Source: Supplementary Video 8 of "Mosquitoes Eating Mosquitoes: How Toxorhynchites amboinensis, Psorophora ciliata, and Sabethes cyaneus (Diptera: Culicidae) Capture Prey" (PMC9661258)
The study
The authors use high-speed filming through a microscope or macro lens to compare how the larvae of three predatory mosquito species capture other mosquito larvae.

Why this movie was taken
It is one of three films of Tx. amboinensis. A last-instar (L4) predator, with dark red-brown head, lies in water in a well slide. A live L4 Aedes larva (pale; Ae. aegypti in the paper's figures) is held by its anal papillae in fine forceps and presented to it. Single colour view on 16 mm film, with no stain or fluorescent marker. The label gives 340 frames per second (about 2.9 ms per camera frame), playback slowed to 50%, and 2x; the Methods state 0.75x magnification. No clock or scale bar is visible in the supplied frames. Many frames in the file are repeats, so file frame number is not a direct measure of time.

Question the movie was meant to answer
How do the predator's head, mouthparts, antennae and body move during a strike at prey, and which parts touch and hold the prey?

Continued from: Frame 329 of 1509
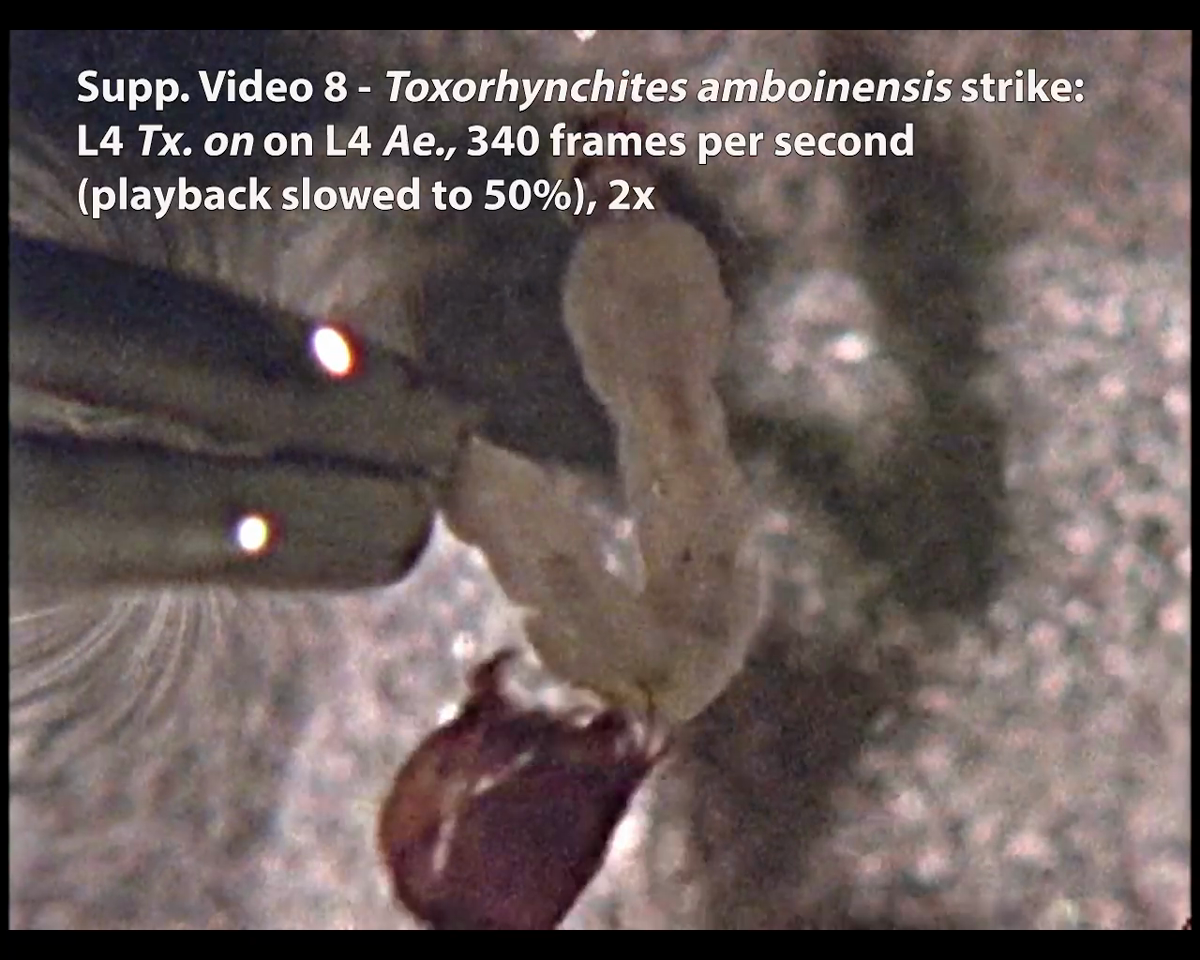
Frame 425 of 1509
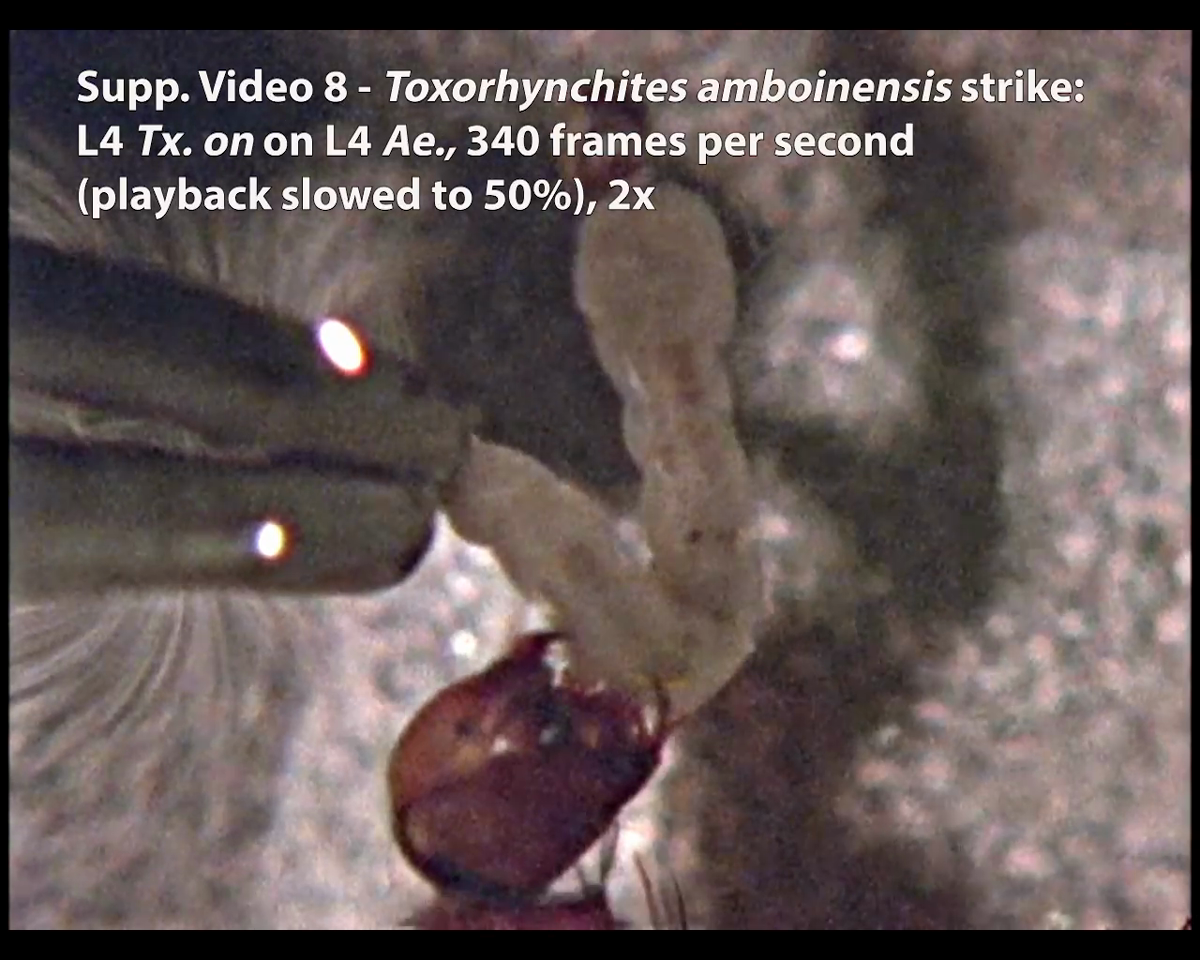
The predator has now closed onto the Aedes abdomen and gone from lunging to holding. Its head advances and rolls or pitches early on, exposing a different capsule surface; after that, head and prey stay almost locked together. A dark, curved hook lies across the abdomen at the prey-side corner, most likely a palatal brush filament, though a mandible is possible. The opposite grasping part no longer stands free but lies along the front edge, its tip near the prey, so both sides have probably closed, although the roll could exaggerate this.

The thorax, with its stout setae, comes into view just behind the head, with no long neck exposed. The body has therefore probably followed the head forward, perhaps as neck muscles shorten.

The prey keeps its bend and shifts only slightly, along with a small forceps movement, so neither thrashing nor a strong pull is evident. Mandibular piercing could be under way out of sight, but no wound is visible.

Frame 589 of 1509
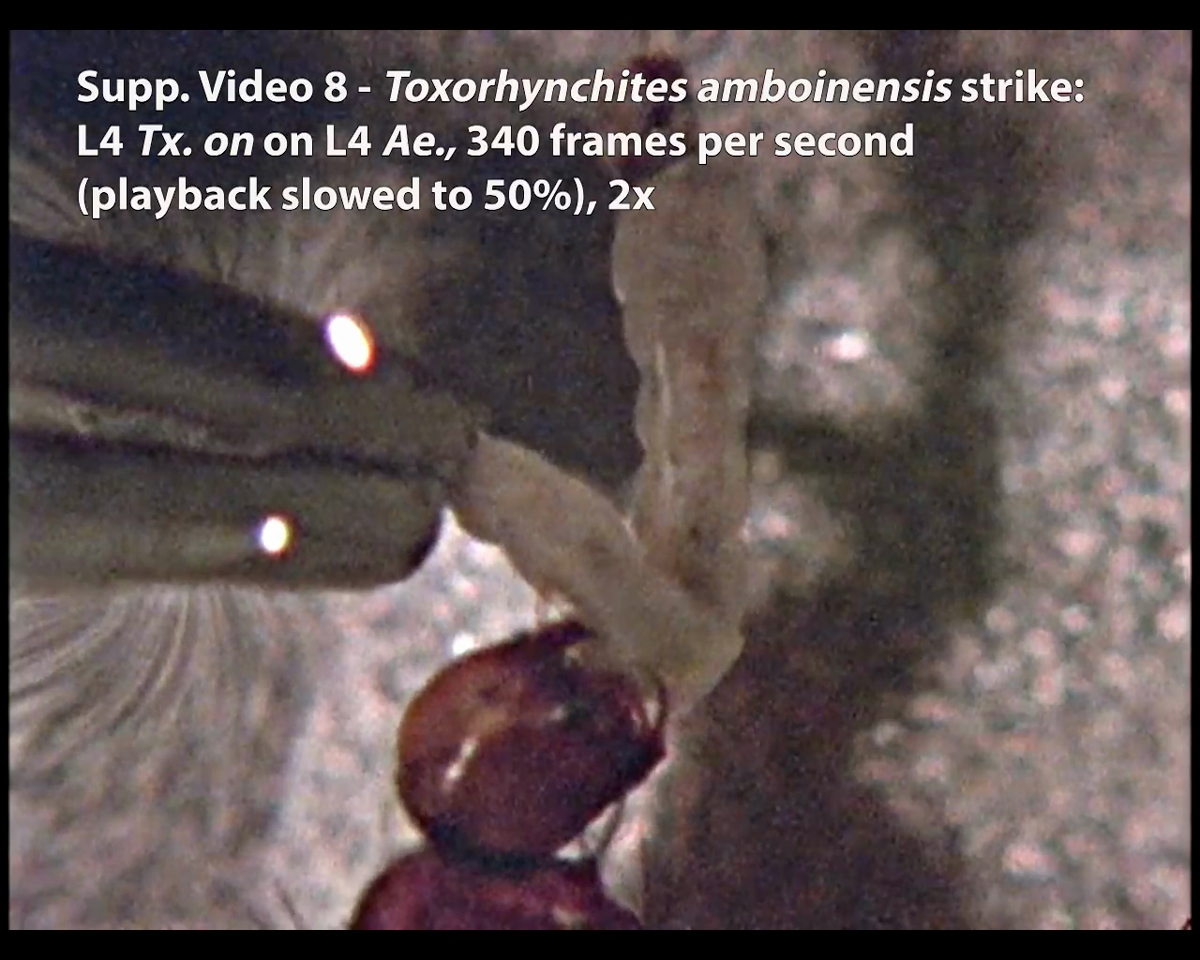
The predator is keeping its grip and bringing its body up behind it, a slow phase compared with the lunge. The dark hook stays across the Aedes abdomen and the head's front edge barely moves, while the rear of the capsule shifts gradually forward and the thorax advances into view. The capsule looks shorter front to back and its reflections slide, so the head is probably pitching about the held prey. Neck and thoracic muscles could do this, seating the jaws more firmly, but the mandibles cannot be seen working.

The prey's abdomen narrows and its fold tightens, with its free front end shifting slightly away from the forceps. The forceps hardly move, so the predator's hold may be pinching or stretching the soft body wall; active flexing or rolling by the prey could look similar. Fluid loss through a puncture is possible, but no wound or leak shows. The prey does not thrash. The palatal brush, if the hook is one, therefore seems to hold as well as gather.

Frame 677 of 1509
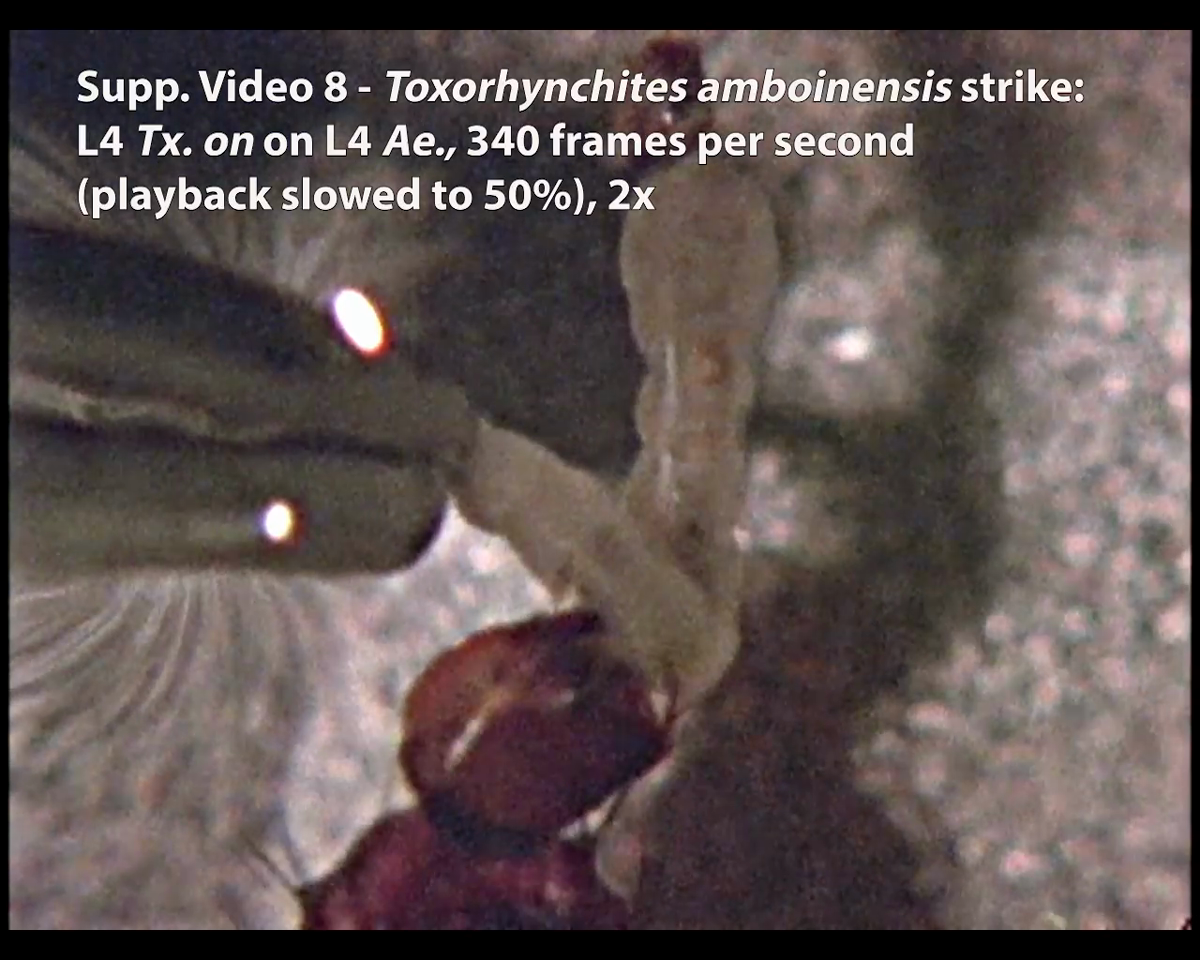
The predator keeps its hold and continues to gather its body behind the head, with no second strike. The thorax advances gradually and broadens into view, travelling farther than the capsule's front edge, while the capsule foreshortens a little more. The head is therefore still pitching about the gripped Aedes abdomen, probably through neck and thoracic muscles that press the mouthparts in.

The forceps and front edge of the head drift a short way in the same direction, so part of this shift could be the advancing body pushing the coupled animals, or simply the experimenter's hand. The curved hook remains at the fold but shows less of its length, as if it has sunk against the soft cuticle or turned with the head.

The prey's folded limbs lie closer together, and its free front part shifts slightly, looking rounder and more scalloped between segments. Compression could be forcing haemolymph forward, but muscle contraction or a slight roll would look similar. It makes no violent escape movement, and neither chewing nor a wound can be seen.

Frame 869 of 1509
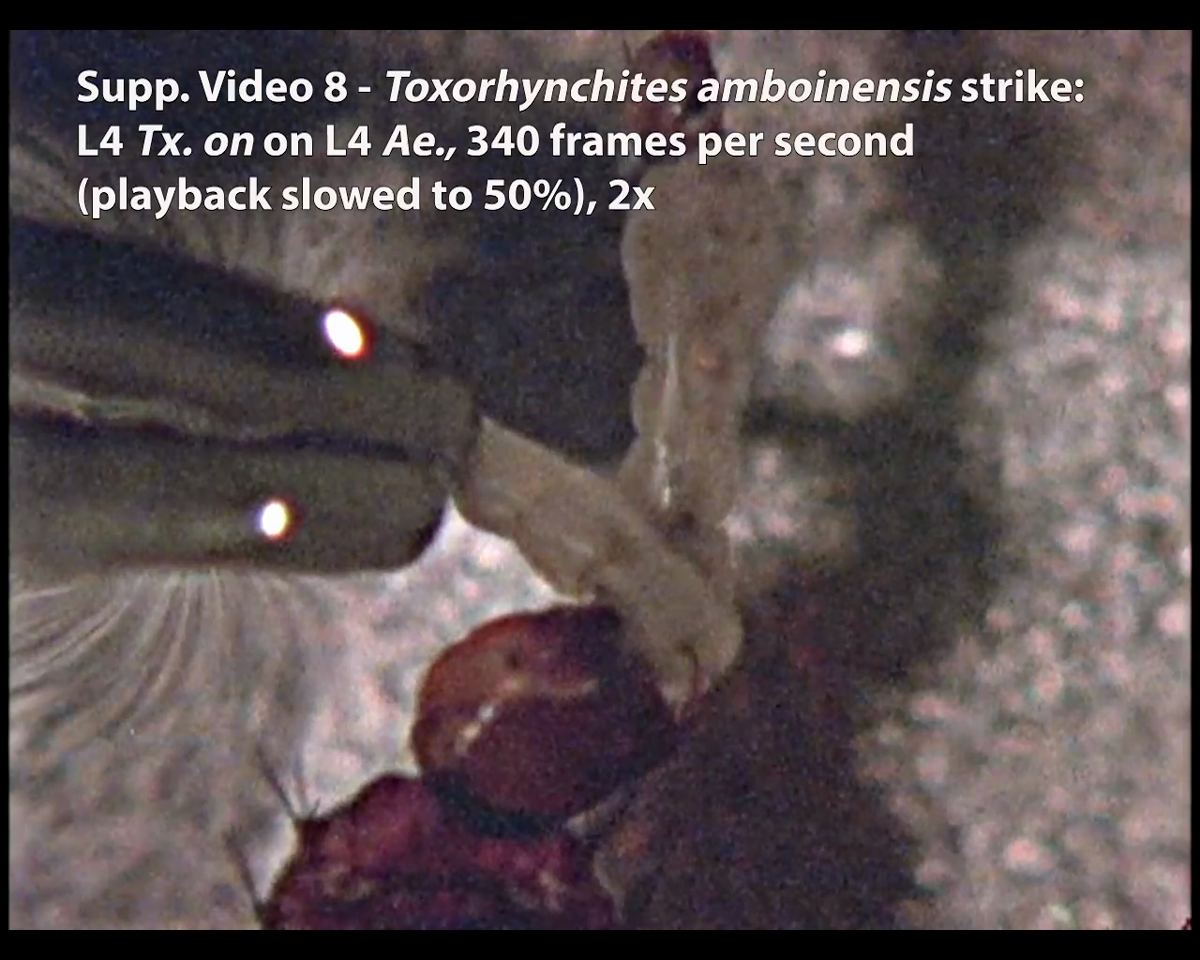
The predator is maintaining its grip and still bringing its body up behind the head, slowly and smoothly, with no fresh strike. The thorax and its stout setae advance further than the capsule and overlap the back of it, while the head's front edge creeps only slightly toward the prey. Neck and thoracic muscles are probably closing the gap, so the body braces the mouthparts against the Aedes abdomen.

The curved hook stays at the fold throughout and is again clearly outlined across the cuticle, so my suggestion that it was sinking in now looks weaker. Steady anchoring by a palatal brush filament, while hidden mandibles bite, fits better, though the hook could itself be a mandible.

The prey's tethered limb gradually crosses over its free limb, whose lower part now looks narrower. Compression or twisting by the predator could cause this, but so could slow prey flexing or the slight forceps rotation. The prey does not thrash, and no wound is visible.

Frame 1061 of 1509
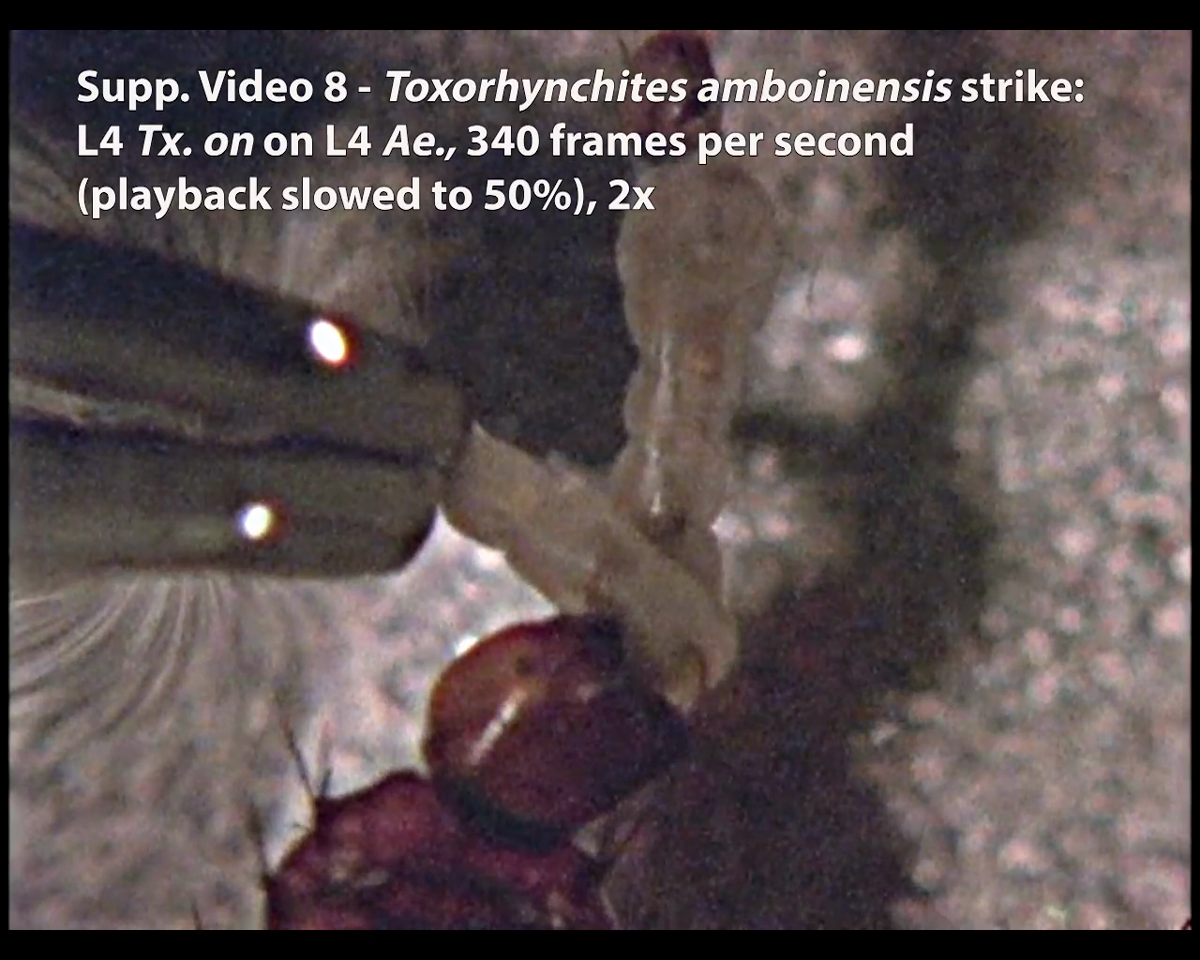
The predator's grip now bears a slight load and holds. The forceps drift slowly away from the predator while its head shifts a smaller distance the other way, partly back toward its own thorax, and the stretch of Aedes abdomen between them lengthens slightly. Some of that pull comes from the experimenter's hand, but the head's opposite drift suggests the predator resists or draws the prey in, probably with neck and thoracic muscles. Slight unfolding or rolling of the prey could also add length.

The curved hook stays at the fold without visible slipping, which supports an anchoring role, although jaws hidden beneath may carry most of the load. The glint on the capsule lengthens and turns, so the head may be rolling a little around its hold. The thorax mostly travels with the head, so the body's forward gathering has nearly finished.

The prey's free limb shifts a little toward the forceps side, too slowly for an escape thrash. Neither chewing nor a wound is visible.

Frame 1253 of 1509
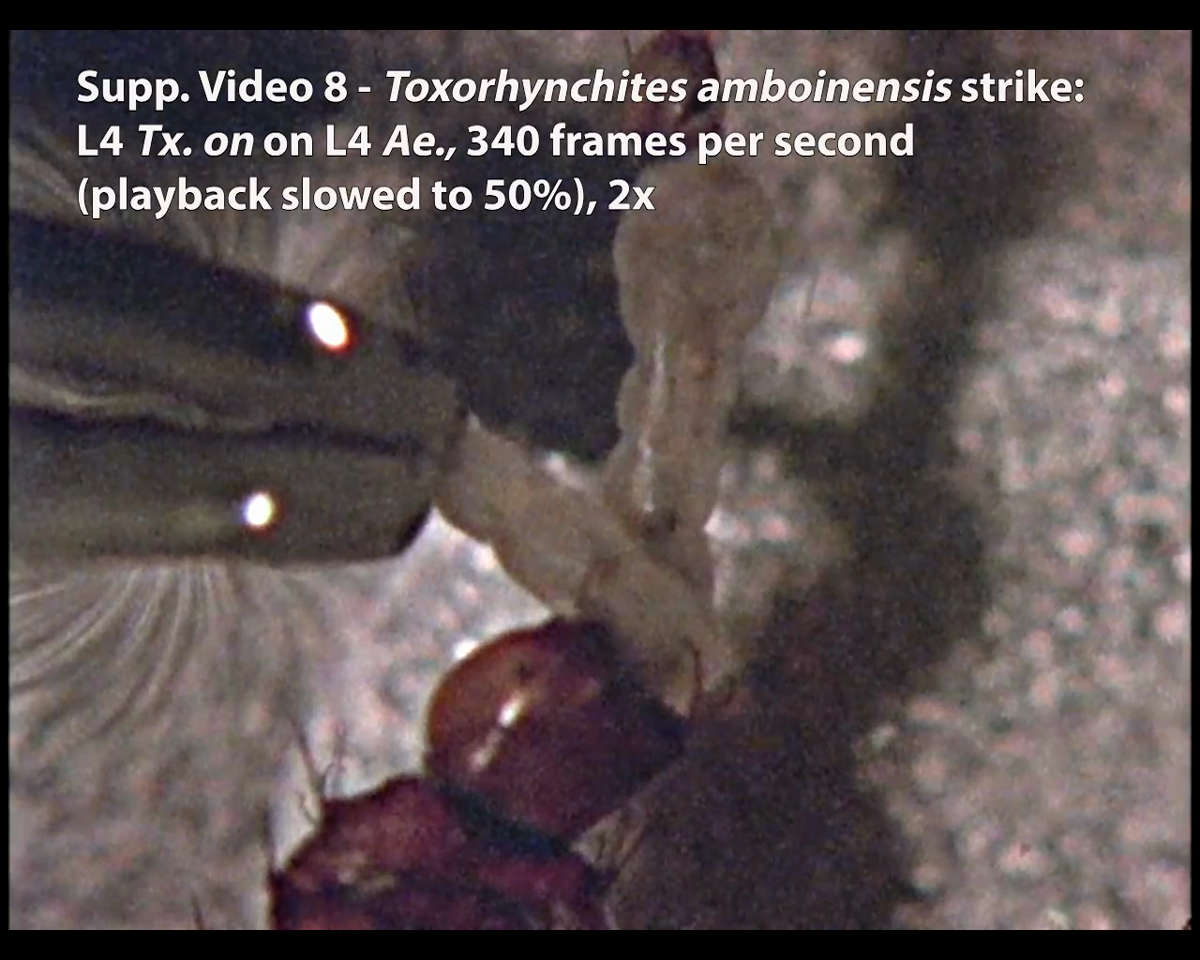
The predator's grip keeps holding as the load continues, and its gathering movement has stopped. The forceps creep further away from it in a slow, steady drift, yet the Toxorhynchites capsule and thorax stay almost in place and the curved hook remains at the fold of the Aedes abdomen. The hold therefore resists the pull without visible slipping. That is what neck muscles and closed mouthparts bracing against prey would do, though the pull is small and the experimenter supplies it.

The prey's abdomen gives instead. A crease, probably a boundary between segments, stands out more clearly across the tethered limb, and the fold looks narrower beside the predator's front edge. Stretch or pinching of the soft body wall could explain both; a slight roll of the prey is also possible. A second dark, reddish point now shows just beyond the hook, perhaps another brush filament or a mandible tip.

The free limb leans only slightly toward the forceps, with no thrash. Feeding cannot be confirmed, as neither chewing strokes nor a wound is visible.

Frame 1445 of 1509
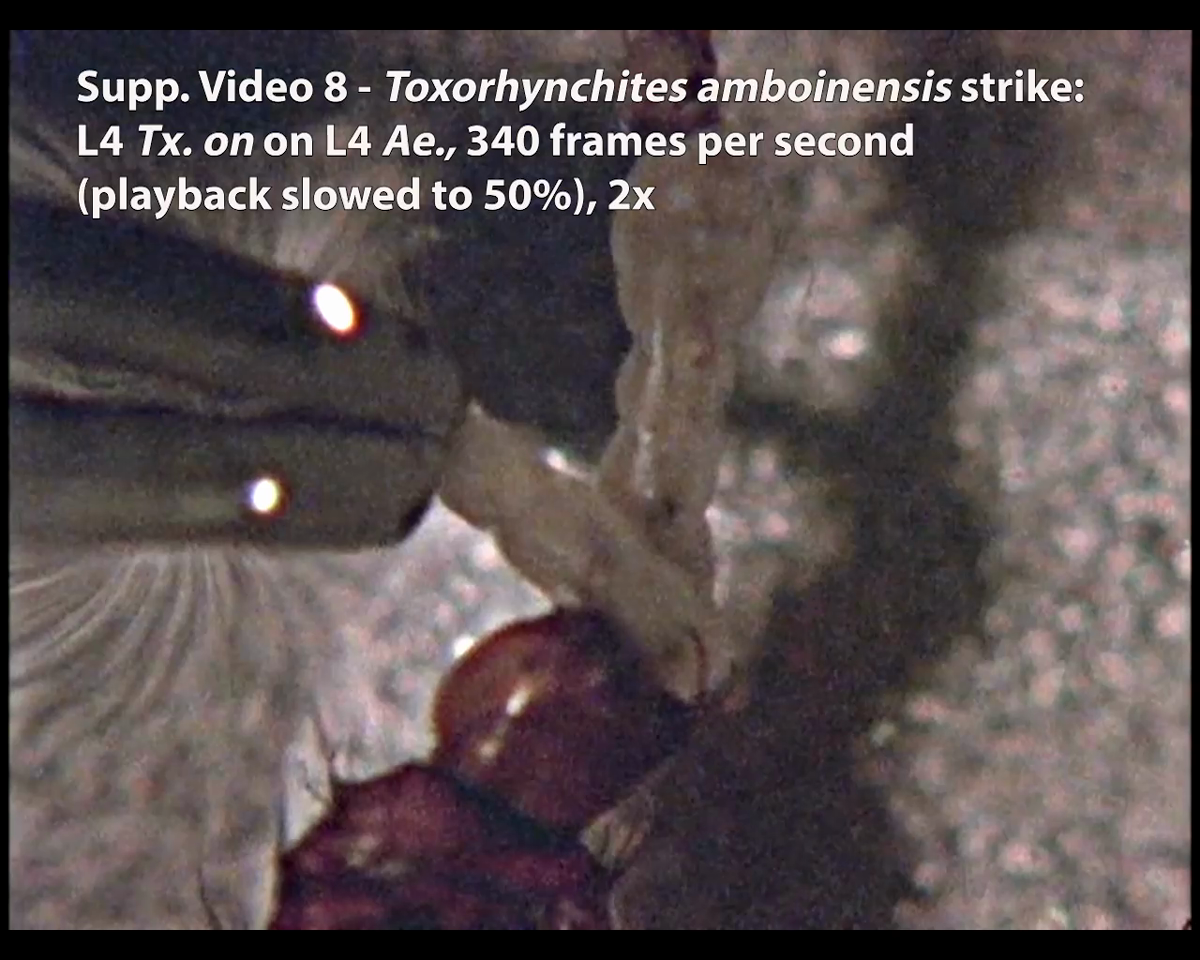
The predator's hold is still intact, and now it moves with its prey instead of staying put against the pull. As the forceps continue their slow drift, the Aedes fold, the Toxorhynchites head and the front of its thorax all shift a short way in the same direction, the predator slightly less than the forceps. The closed mouthparts are probably transmitting the pull to the predator's body, although it could also be creeping forward by its own thoracic muscles.

The curved hook keeps its place at the fold throughout, with no visible release, slip or second strike. This supports sustained anchoring, but cannot show whether a palatal brush filament or a hidden mandible bears the load.

The crease across the prey's tethered limb gradually fades while the pull persists, so my reading of it as a sign of stretch now looks weaker; slight rolling of the abdomen is more likely. The prey neither thrashes nor shows a wound, and chewing is still not evident.

